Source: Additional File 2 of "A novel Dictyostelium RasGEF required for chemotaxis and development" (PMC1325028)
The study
The authors disrupt the gene rasGEFM, which encodes a putative Ras guanine nucleotide exchange factor, in the amoeba Dictyostelium discoideum, and compare the null strain (HSB61) with its parent AX2 in development, cAMP signalling and cell movement.

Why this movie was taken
It is one of three micropipette chemotaxis movies (AX2; HSB61; HSB61 pulsed with cAMP). Here HSB61 cells were starved for 5 hours in shaken suspension, without cAMP pulses, and plated on a glass-base dish. A microcapillary filled with 1 mM cAMP, whose tip is near the centre of the frame, releases the attractant by passive diffusion. Single panel, transmitted light DIC, no fluorescent marker; 100x oil objective according to the legend of the companion movie. The printed clock runs from 18:38:53 to 18:47:46, about 9 min over 117 frames (about 4.6 s per frame on average). No scale bar. The printed label "ma11 t8" is not explained and may not match the stated 5 hours.

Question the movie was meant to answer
How do cells of this strain change shape and move when exposed to a local cAMP source?

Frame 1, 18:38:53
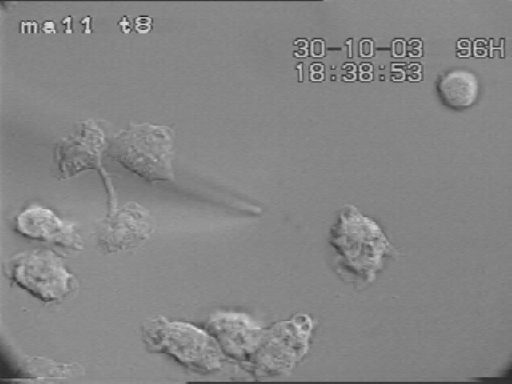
These are starved Dictyostelium amoebae, which normally switch from feeding to aggregation by relaying pulses of cAMP. In wild-type cells, the receptor cAR1 and its G protein activate Ras and PI3K on the side nearest the source, F-actin assembly pushes out a front there, and myosin II contracts the rear and suppresses side protrusions. The pulses also raise expression of cAR1 and other aggregation genes, so starved cells become elongated and sensitive. The gene for RasGEFM is expressed throughout growth and early development (PMC1273635), so its loss could act at any of these steps. The capillary supplies a steady cAMP gradient and so bypasses the need for neighbours to signal. It asks whether cells lacking RasGEFM, and given no pulses, can read that gradient and polarise. The companion movies print t5 and t10 for 5 and 10 hours, so the "t8" here probably means 8 hours of starvation rather than 5.

At this moment the cells look poorly polarised. Most are broad and irregular, with thin ruffles and small lobes on several sides and no shared front toward the tip; the amoeba nearest the tip on its open side is also blunt. One distant cell is round, probably loosely attached. Two spread bodies beside the capillary are joined by a long, thin bridge: daughters finishing cytokinesis by crawling apart, one cell stretched between two adhesive ends, or two cells sharing a stretched adhesion would all look like this. Round vesicles in one cell of the cluster could be macropinosomes or contractile vacuoles. A single frame cannot show whether any cell is responding.

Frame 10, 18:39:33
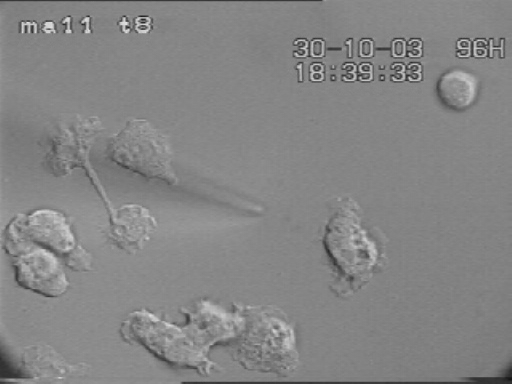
The amoebae are actively remodelling their actin but not yet committing to a front toward the cAMP source. The cell facing the open tip pushes a small lobe from its tip-facing side, then loses it within about 25 s, while thin lamellae spread from its two ends and its far side. Actin assembly is therefore working, but no front wins; probably Ras/PI3K signalling is weakly biased, or myosin II is not suppressing the other protrusions. Forty seconds is too short to call this a failure to sense cAMP.

In the cluster, the left cell creeps outward, opening a gap beside its neighbour, and the right cell flattens into a broad lamella. Their movements share no direction toward the tip.

The bridged pair draws its link straight and longer as the upper body spreads away. The link is therefore under tension from two adhesive, pulling ends. Daughters separating by traction, one stretched cell or a shared adhesion would all do this.

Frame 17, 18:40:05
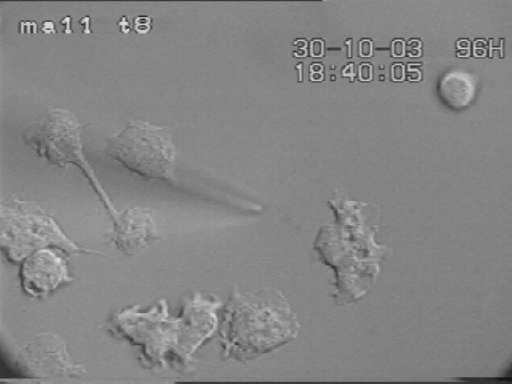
The amoebae can make a front and a rear, but the cAMP gradient is not yet setting where these lie. In the pair farthest along the capillary side, the upper cell spreads broadly away from the tip while its tip-facing lobe narrows, sends out a thin process, and is drawn into a taut strand. This is probably a contracting rear leaving a retraction fibre, though the process may have begun as a filopodium.

The cell facing the open tip flattens and becomes angular. A bulge on its tip-facing side appears by 18:39:56 and lasts to the end, as its far-side lamella shrinks. That could be a weak bias toward cAMP, but lobes persist elsewhere and the body barely moves.

In the cluster, the right cell detaches from its neighbours, which push out short projections on several sides, as if competing protrusions are poorly suppressed. The bridged pair stays linked; the upper cell compacts and shifts farther away.

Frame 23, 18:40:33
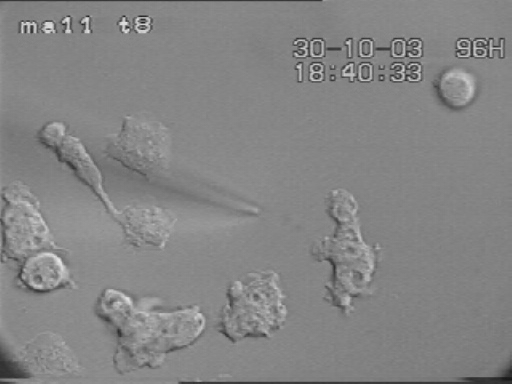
The amoebae are becoming more polarised, but their axes still disagree. The cell facing the open tip narrows and sends a smooth, rounded lobe from one end, mostly across the gradient rather than up it, while its opposite end tapers. Actin and pressure from cortical contraction probably both drive such lobes. In the cluster, the two remaining cells press so closely that their outlines run together; their shared outline raises a cup-edged lobe across the gradient, perhaps a macropinocytic cup, with a second, smooth lobe on its other side. The detached neighbour draws in its far edge and shifts about a quarter of its length tipward: consistent with attraction, but only one cell.

In the bridged pair, the upper body narrows and a thick bulge enters the link while the lower body spreads tipward. Cytoplasm is probably being drawn along a continuous bridge, which weakens the adhesion explanation and fits incomplete cytokinesis or one stretched cell.

The upper cell of the far pair withdraws its strand as it narrows and extends, supporting the retracting-rear reading.

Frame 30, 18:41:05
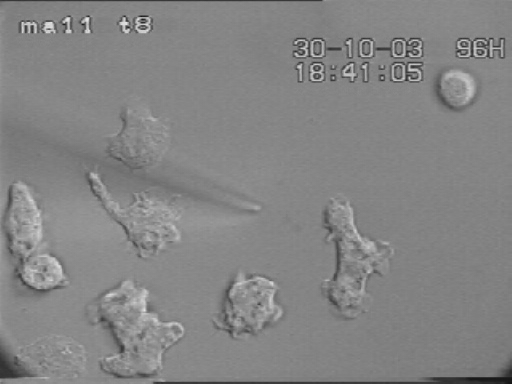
The linked pair resolves into what behaves as one amoeba: the upper body empties through the link within about 20 s, leaving a thin, shrinking tail behind the spread lower body, which enlarges and sends ragged projections from its outer edges, including the tip-facing side. Cortical contraction, probably by myosin II, likely squeezes cytoplasm forward while the adherent end anchors the cell. One stretched cell fits this best, although daughters re-merging through an uncut bridge cannot be excluded. Its tail points away from the tip to within about 50 degrees, so this is the clearest alignment with the gradient so far, but the stronger adhesive end could simply have won.

Other cells still disagree. The amoeba facing the open tip loses its tip-facing projections and builds a lamella on its far side, weakening the hint of bias. The cell across the capillary begins a lobe directed away from the source. In the cluster, the two pressed-together cells lose their cup to ruffles while the smooth side lobe retracts to a vesicle-bearing knob, and the detached neighbour stops advancing.

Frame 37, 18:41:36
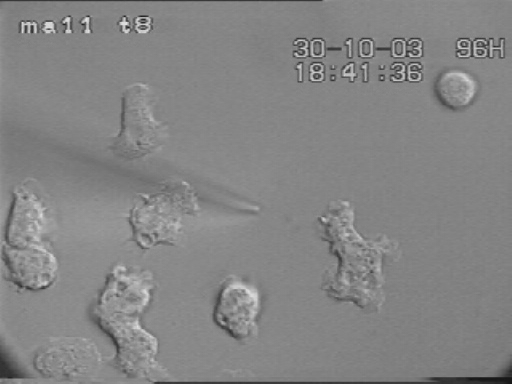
The formerly linked amoeba finishes becoming one cell and now has the clearest front-rear axis aimed at the cAMP source. Its tail slackens into a short hook by 18:41:15 and is absorbed by about 18:41:28, probably by myosin II contraction once adhesion fails. The merged body spreads over no more glass than an ordinary single cell, so it is not two full-sized cells fusing. Meanwhile a thin, ruffling lamella extends on its tip-facing side and persists, as expected if Ras/PI3K signalling and actin assembly are now biased there. The recovered membrane and cytoplasm may help feed this front. The front also runs beside the capillary, so surface guidance remains possible.

Its neighbours do not share this axis. The cell across the capillary narrows into a column and shifts away. The cell facing the open tip still ruffles on its far side without advancing. The detached cluster cell draws in its projections and becomes compact, probably through cortical contraction and weaker adhesion. The other two cluster cells become distinguishable again: a thick, ruffling body sits partly over a flatter one, which narrows at a waist below it.

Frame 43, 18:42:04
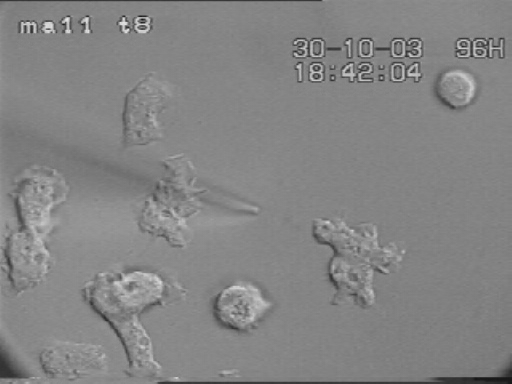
The amoebae are polarising more strongly, but their fronts still point different ways. The formerly linked amoeba turns its ruffling front across the gradient and over the capillary shaft, while its trailing edge narrows among fine retraction fibres. Its body still comes slightly nearer the tip, but the front was not steadily steered there.

The two overlapping cluster cells remodel together. The flatter one thins into a stalk that trails away from the group, probably a rear under myosin II contraction. Above it the thick body widens sideways, with ruffles on one side and, by 18:42:00, a thin lamella on the side nearer the tip. Because the bodies overlap, rival edges here may belong to different cells. Their detached neighbour rounds up further, keeping one small point aimed beside the source.

The amoeba facing the open tip bends one lobe tipward but keeps several others, so little net advance follows. This fits weak suppression of rival fronts, though without AX2 for comparison it cannot be assigned to RasGEFM loss. The cell across the capillary withdraws its rear and keeps moving away.

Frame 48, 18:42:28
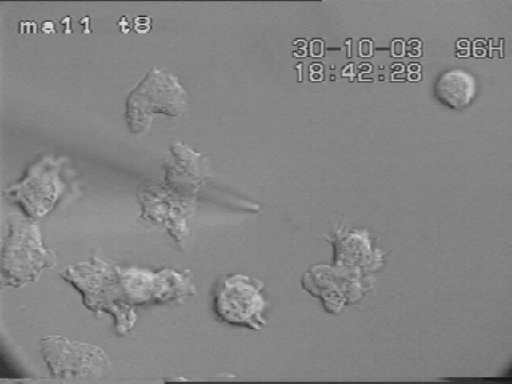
The amoebae can clear an old rear quickly, but they still do not choose one front. The flat left cluster cell pulls in most of its stalk by 18:42:20, leaving a short knob, while its body spreads away from the source side, probably by myosin II retraction behind and actin assembly ahead. The thick amoeba that lay on it slides off toward the source side, ruffling at that end, so the pair separates in opposite directions. Pushing apart on contact could explain this as well as any signal.

The amoeba facing the open tip withdraws its tipward lobe and compacts into two lobes: fine spikes, perhaps filopodia or retraction fibres, on one and a smooth rounded bulge beside the source on the other. That bend toward cAMP was therefore transient. The rounded detached cell also replaces its single point with short projections on different sides.

The cell across the capillary stops moving straight away: its lamella swings sideways, partly tipward, as its rear shortens. This could be early steering or a random turn. The formerly linked amoeba extends farther across the shaft, its rear tapering. Beyond it, the upper cell of the far pair lifts a broad ruffled fan beside the shaft and narrows its link to the cell behind.

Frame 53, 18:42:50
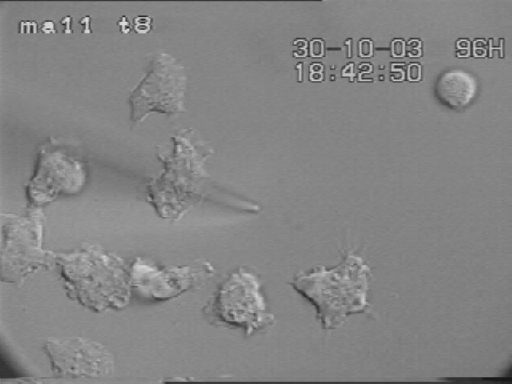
The amoebae are consolidating scattered lobes into compact bodies, but still without a shared front toward cAMP. The cell facing the open tip draws its spiky lobe into the body and flattens into an angular shape with several corners. Fine fibres remain where that lobe shrank, so those spikes may partly be retraction fibres left by adhesions. One corner points to the source side, but others persist.

The left cluster cell absorbs its knob and rounds out. A clear boundary now separates it from its thicker, elongated neighbour, which extends a thin end away from the group and partly tipward.

The cell across the capillary extends away again as its tail thins, so its tipward swing looks like a random turn. The formerly linked amoeba withdraws its rear point and becomes spikier at its far end. At the cluster's edge, another cell's processes touch two neighbours; contact could also bias their protrusions.

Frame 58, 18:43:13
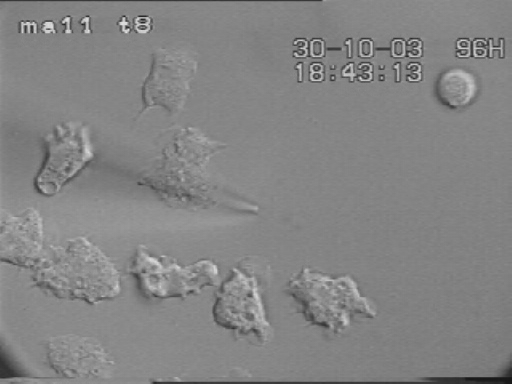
The amoebae can polarise cleanly within seconds, but the axis is still not set by the cAMP source. The cell beside the distant shaft loses contact with the edge cell's process, then stretches from a thick, partly raised body into a wedge. It has a ruffled, lobed front and a smooth, narrow rear, probably shaped by actin assembly and myosin II contraction respectively. A round vesicle sits in that rear, likely a contractile vacuole. As the wedge forms, its axis swings from about 55 to about 75 degrees off the tip, so it ends up pointing mostly across the gradient; release from contact may have freed it to choose this axis.

The detached cluster cell is the counterexample: from about 18:42:55 it spreads a thin, rounded lamella on its tipward side while its body tapers that way, the clearest source-facing protrusion now, though with little advance.

The cell facing the open tip loses its long tipward fibres and extends a lobe on its far side. The formerly linked amoeba flattens with several corners, and the left cluster cell spreads toward the edge cell, away from the source.

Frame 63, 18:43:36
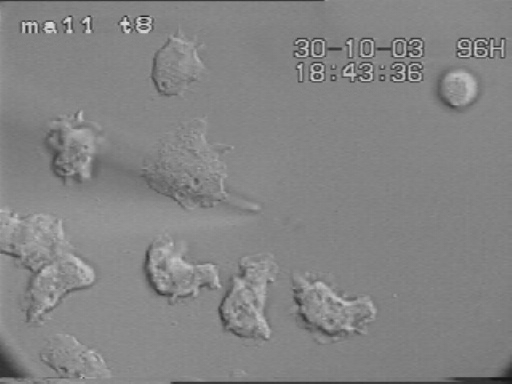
The amoebae can build polarity and take it apart within half a minute, which points to unstable axes rather than defective motility. The cell beside the distant shaft loses its wedge by 18:43:28: its smooth rear shortens and projections rise around the body, so the clean axis I described was brief. Its rear vesicle shrinks first, fitting a contractile vacuole emptying, though the cell also shifts in focus.

The left cluster cell polarises away from cAMP. From 18:43:18 it sends out a narrow process that thickens as cytoplasm enters, while its source-facing edge smooths and retracts, probably a myosin II-contracted rear. The edge cell presses against it, so contact may help set this axis.

The detached cell's tipward lamella instead persists and fills into a thick lobe behind a waist, strengthening the case for source-directed protrusion, but its rear hardly follows. Its elongated neighbour also bends a ruffling end tipward. The formerly linked amoeba spreads broadly over the shaft, and the far-side cell withdraws its tail while moving away.

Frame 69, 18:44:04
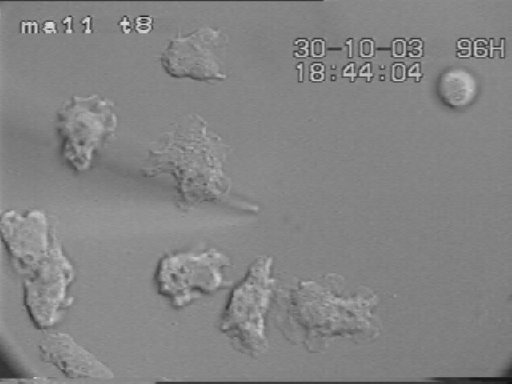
The amoebae keep rebuilding fronts and rears, and the cAMP source still does not rule the choice. The cell beside the distant shaft re-forms its wedge on a similar axis: projections at its rear merge into a narrow, vacuole-containing tail as a broad ruffled front advances across the gradient, roughly at right angles to the tip. My emphasis on unstable axes was too strong here, since some polarity, perhaps a myosin II-rich rear, may outlast the loss of shape.

The detached cell's tipward lobe thins to a point while a thin lamella spreads at its opposite end, weakening the case for stable attraction. The cell facing the open tip flattens with rounded lamellae on several sides, as if actin assembly is active but poorly confined. The elongated neighbour draws its two arms together and briefly raises a spike; the closing hollow could be a macropinocytic cup or simply folded ruffles.

The left cluster cell retracts its tipward knob and fills its far end, still against the edge cell.

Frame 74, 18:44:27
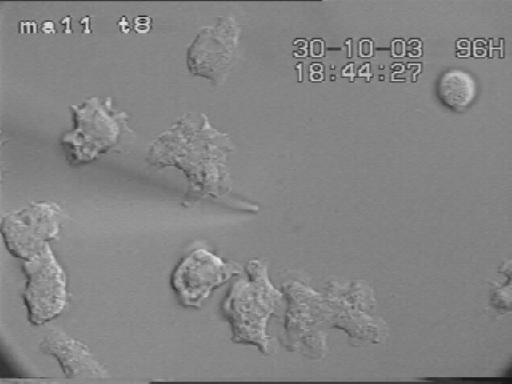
The amoebae remodel quickly, but a source-facing protrusion still rarely carries the body with it. The edge cell pushes out a thin ruffle on its tip-facing side by 18:44:09, which fills into a rounded lobe and bears fine spikes at the end. This could be cAMP-biased actin assembly, although the cell's contact with the left cluster cell may favour its free side.

The formerly linked amoeba does the reverse: its part nearest the tip thins to a stalk with a small adherent foot, while a smooth lamella appears on its far side. Its rear is thus nearest the source, probably under myosin II contraction.

The detached cell keeps a blunt tipward knob and draws its opposite lamella into a point, restoring some source-directed polarity without clear advance. The elongated neighbour rounds up with a raised rim, fitting a macropinocytic cup or folded ruffles.

The cell beside the distant shaft loses its wedge again as its tail broadens into lobes, so any lasting polarity is weak. A new cell enters from the far side, too little visible to judge.

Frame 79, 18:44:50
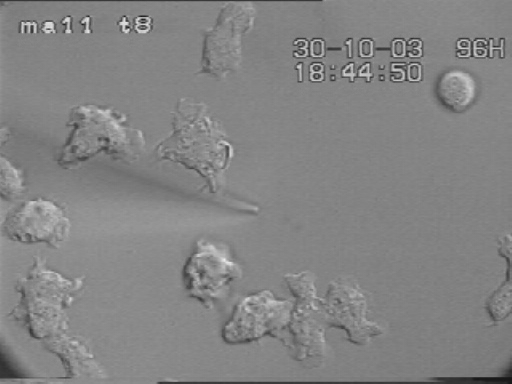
The amoebae change shape readily when contacts break, yet most still do not align with the cAMP source. The left cluster cell and edge cell draw their contact into a narrow neck by 18:44:41 and part by 18:44:50. The edge cell rounds up with a small ruffle. The left cluster cell bristles with projections that began before the break, so release alone cannot explain them; it now touches another cell behind it, and its source-facing points are only some of many.

The detached cell loses its tipward knob by about 18:44:41 and presses sideways against the cell facing the open tip, its opposite edge becoming smooth. That ends its source-directed polarity. The cell it presses on has flattened and pinched into two lobes joined by a waist. Together the lobes cover only about a third more glass than the single cell did, so one flattened cell pulled by two competing ends is more likely than two cells.

The formerly linked amoeba keeps its narrow end nearest the source while a curved ruffle, perhaps a macropinocytic cup, rises on its flank and a thin lobe extends opposite. The cell beside the distant shaft spreads one lamella partly tipward, and the far-side cell continues away, trailing a fine fibre.

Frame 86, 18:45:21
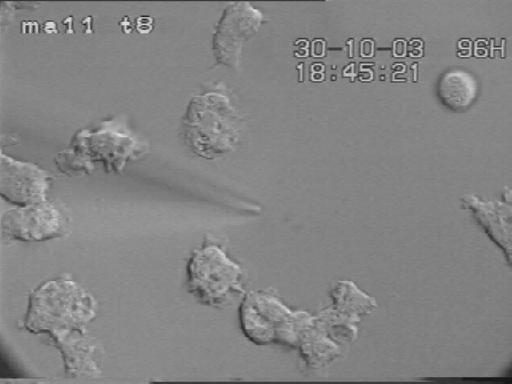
The amoebae are mostly clearing old protrusions and compacting, and cAMP still does not set a shared axis. The formerly linked amoeba pulls in its narrow source-facing end and flank ruffle by 18:45:09, then becomes oval with fine spikes all round. Its body draws away from the tip, supporting that end as a rear, probably retracted by myosin II, but no dominant front follows. The left cluster cell likewise trades its projections for a rounded body, still joined to the cell behind.

A neighbour's process reaches the edge cell by 18:44:56, and the contact broadens. The edge cell rounds up, then flattens with a thin lamella toward the source, which contact or cAMP could bias. Its round vacuole disappears by 18:45:18, perhaps by contractile-vacuole discharge.

The elongated neighbour loses its raised rim and extends short tipward spikes, but also touches the detached cell. The waisted cell, pressed against the detached cell's other side, withdraws its tipward lobe. A cell entering opposite the open tip points a narrow process sourceward, a candidate response whose persistence is untested.

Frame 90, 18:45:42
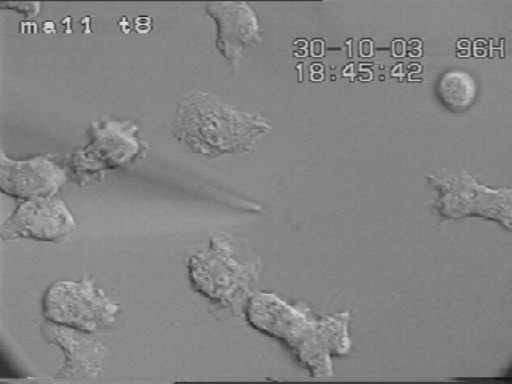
Several amoebae on different sides of the source now bring their bodies along behind a source-facing front, the first sign of a shared bias toward cAMP. The entering cell opposite the tip passes its persistence test: its narrow process broadens into a spiky, ruffled front that advances about one round-cell diameter, with cytoplasm following as a column. The edge cell fills its lamella into a smooth body and narrows its rear, and the left cluster cell extends a pointed end partly tipward as its opposite edge follows. Ras/PI3K-biased actin assembly in front and myosin II contraction behind would explain this, but contact or a chance alignment could contribute.

The bias is not universal. The formerly linked amoeba respreads into a wedge pointing mostly across the gradient, the far-side cell keeps its tail nearest the source, and the waisted cell absorbs its tipward lobe as the smooth detached cell lies against it. The elongated neighbour keeps a tipward knob and adds a side lamella. The cell beside the distant shaft gathers into a bristling body.

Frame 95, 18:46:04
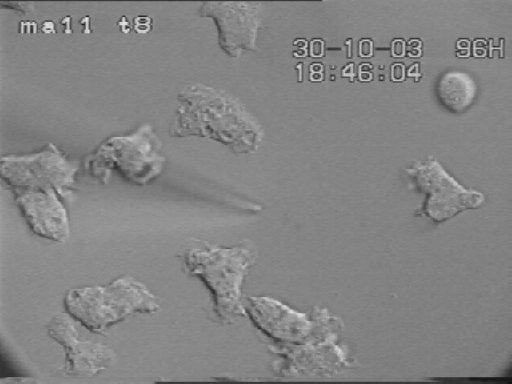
Source-directed polarity now holds in several amoebae and in three of them carries the body with it, strengthening the case for cAMP guidance. The cell opposite the open tip keeps its ruffled front aimed at the source while its rear shortens into a rounded knob and follows, as expected if myosin II contraction keeps pace with actin assembly in front. The left cluster cell spreads a thin lamella partly tipward by 18:45:51; cytoplasm fills it into a lobe, the rear edge advances, and its link to the cell behind weakens. The cell beside the shaft shifts roughly four-fifths of a round-cell diameter nearer the tip over the last 40 s or so and raises curved ruffles, possibly a macropinocytic cup.

The elongated neighbour merges its knob and side lamella into one broad, ruffled source-facing front with a narrow rear, but its body does not advance. The edge cell instead lengthens across the gradient, so I overstated its source-directed front. The formerly linked amoeba loses its sideways point and turns one end partly tipward. The far-side cell shortens its source-facing tail, still a rear. The flat waisted cell begins to slide out from beneath the smooth detached cell, on the side away from the source. Contact or chance could explain individual cases, but less easily the agreement among separated cells.

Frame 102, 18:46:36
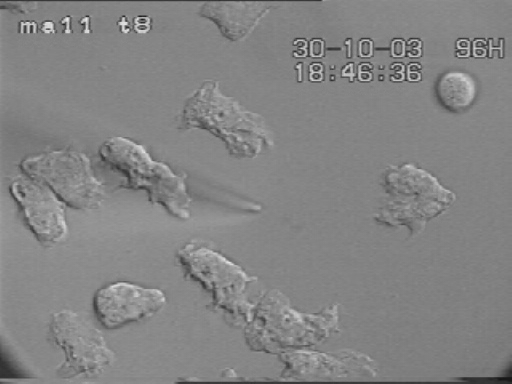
Several separated amoebae now move toward the cAMP source, strengthening the case for guidance. The cell beside the shaft gives the clearest new example: its raised ruffles subside, a thin sheet emerges tipward by 18:46:21, and within 15 s cytoplasm thickens it into a column aimed near the tip. One front has outcompeted the ruffles, probably through Ras/PI3K-biased actin assembly with myosin II clearing the sides, although the shaft could also guide it.

The cell opposite the tip absorbs its rear knob as its body advances, but its front splits into lobes before filling out, so the direction persists without a single tidy front. The left cluster cell frees itself from the cell behind, draws up its rear and rounds its lamella into a smooth lobe; cortical pressure may contribute. The amoeba touching the edge cell also advances tipward.

Others do not join. The flat, waisted cell finishes emerging from beneath the detached cell by 18:46:13 and spreads a thin lamella away from the source, while the detached cell spreads back over the free glass. The elongated neighbour loses the half of its front nearer the tip and now points past the source, while the far-side cell keeps leaving. The response remains uneven.

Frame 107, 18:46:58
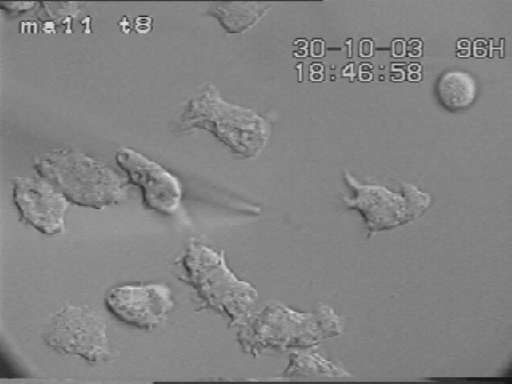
The cAMP-directed response continues and bodies keep following, but fronts remain untidy and poorly anchored. The cell beside the shaft extends its column into a fine point by 18:46:41, and then that process blurs as it leaves the focal plane, while cytoplasm gathers behind it and the vesicle-bearing rear moves forward. Its front has probably lifted off the glass, perhaps because adhesion is weak or because it climbs the nearby glass or reaches into a gradient from above. It also points somewhat beside the tip, so I overstated its clean aim.

The cell opposite the tip advances roughly four-fifths of a round-cell diameter, although its leading side breaks into lobes and one long spike: direction persists without one dominant front. The left cluster cell trades its smooth lobe for a broad, curved ruffle as its rear follows, and the amoeba touching the edge cell spreads tipward until it nearly meets the shaft cell.

The formerly linked amoeba fills a smooth lobe at its end nearer the source and narrows its opposite, ragged end, a late polarity switch. The edge cell shortens instead.

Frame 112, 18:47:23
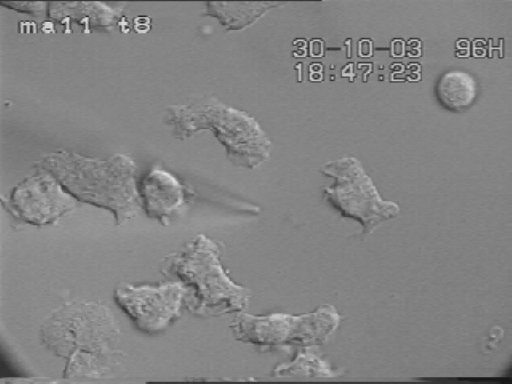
The cAMP-directed response becomes uneven again: a source-aimed front can collapse in seconds, while other bodies keep advancing. The cell beside the shaft loses its raised tipward process by about 18:47:09, then draws in its vesicle-bearing rear and compacts. A curved flap rises on its side toward the tip at 18:47:13 but soon shrinks. Poor anchoring of the front, followed by myosin II contraction all round, could explain this. The amoeba behind spreads broadly against it, so crowding may contribute.

The cell opposite the tip remains the strongest case for guidance. It trades its front spike for a blunter front, narrows its rear to a knobbed tail and again advances roughly four-fifths of a round-cell diameter, though its front now aims beside the tip.

The left cluster cell extends a tipward corner that touches the elongated neighbour by about 18:47:18. The formerly linked amoeba spreads its ragged end again, weakening the polarity switch I proposed. A distant cell flattens into a thin, nearly radial sheet, without clear bias.

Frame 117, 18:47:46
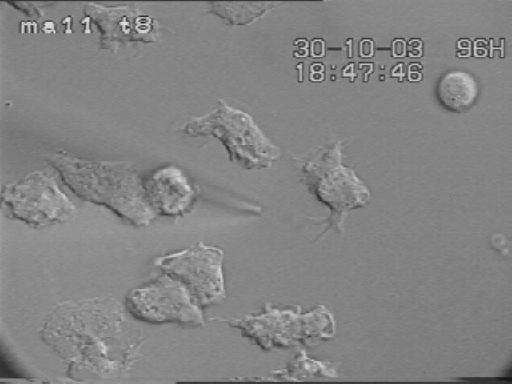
The movie ends with cAMP biasing where some bodies go, while fronts still compete. The cell opposite the tip draws in its knobbed rear and advances roughly half a round-cell diameter sourceward, then by 18:47:40 sends branched, spiky processes out to both sides: direction persists despite poor suppression of side protrusions, probably reflecting loosely confined Ras/PI3K activity or myosin II.

The formerly linked amoeba narrows its ragged end and shifts toward its opposite end, so I discounted its polarity switch too soon. The amoeba behind the shaft cell loses its lobes and becomes a smooth wedge tapering to the rear, while the shaft cell stays compact, its side process lasting only seconds.

The elongated neighbour retracts its far end by 18:47:33 and compacts with ruffled edges as the left cluster cell presses closer. The once-detached cluster cell, now lying farther from the source, becomes bristly, with a curled rim at one end; from the other end a thin strand reaches toward that pair, perhaps a filopodium or adhesive tether.

HSB61 cells can thus respond, unevenly and late; this movie alone cannot say whether the loss of RasGEFM or the missing pulses is to blame.

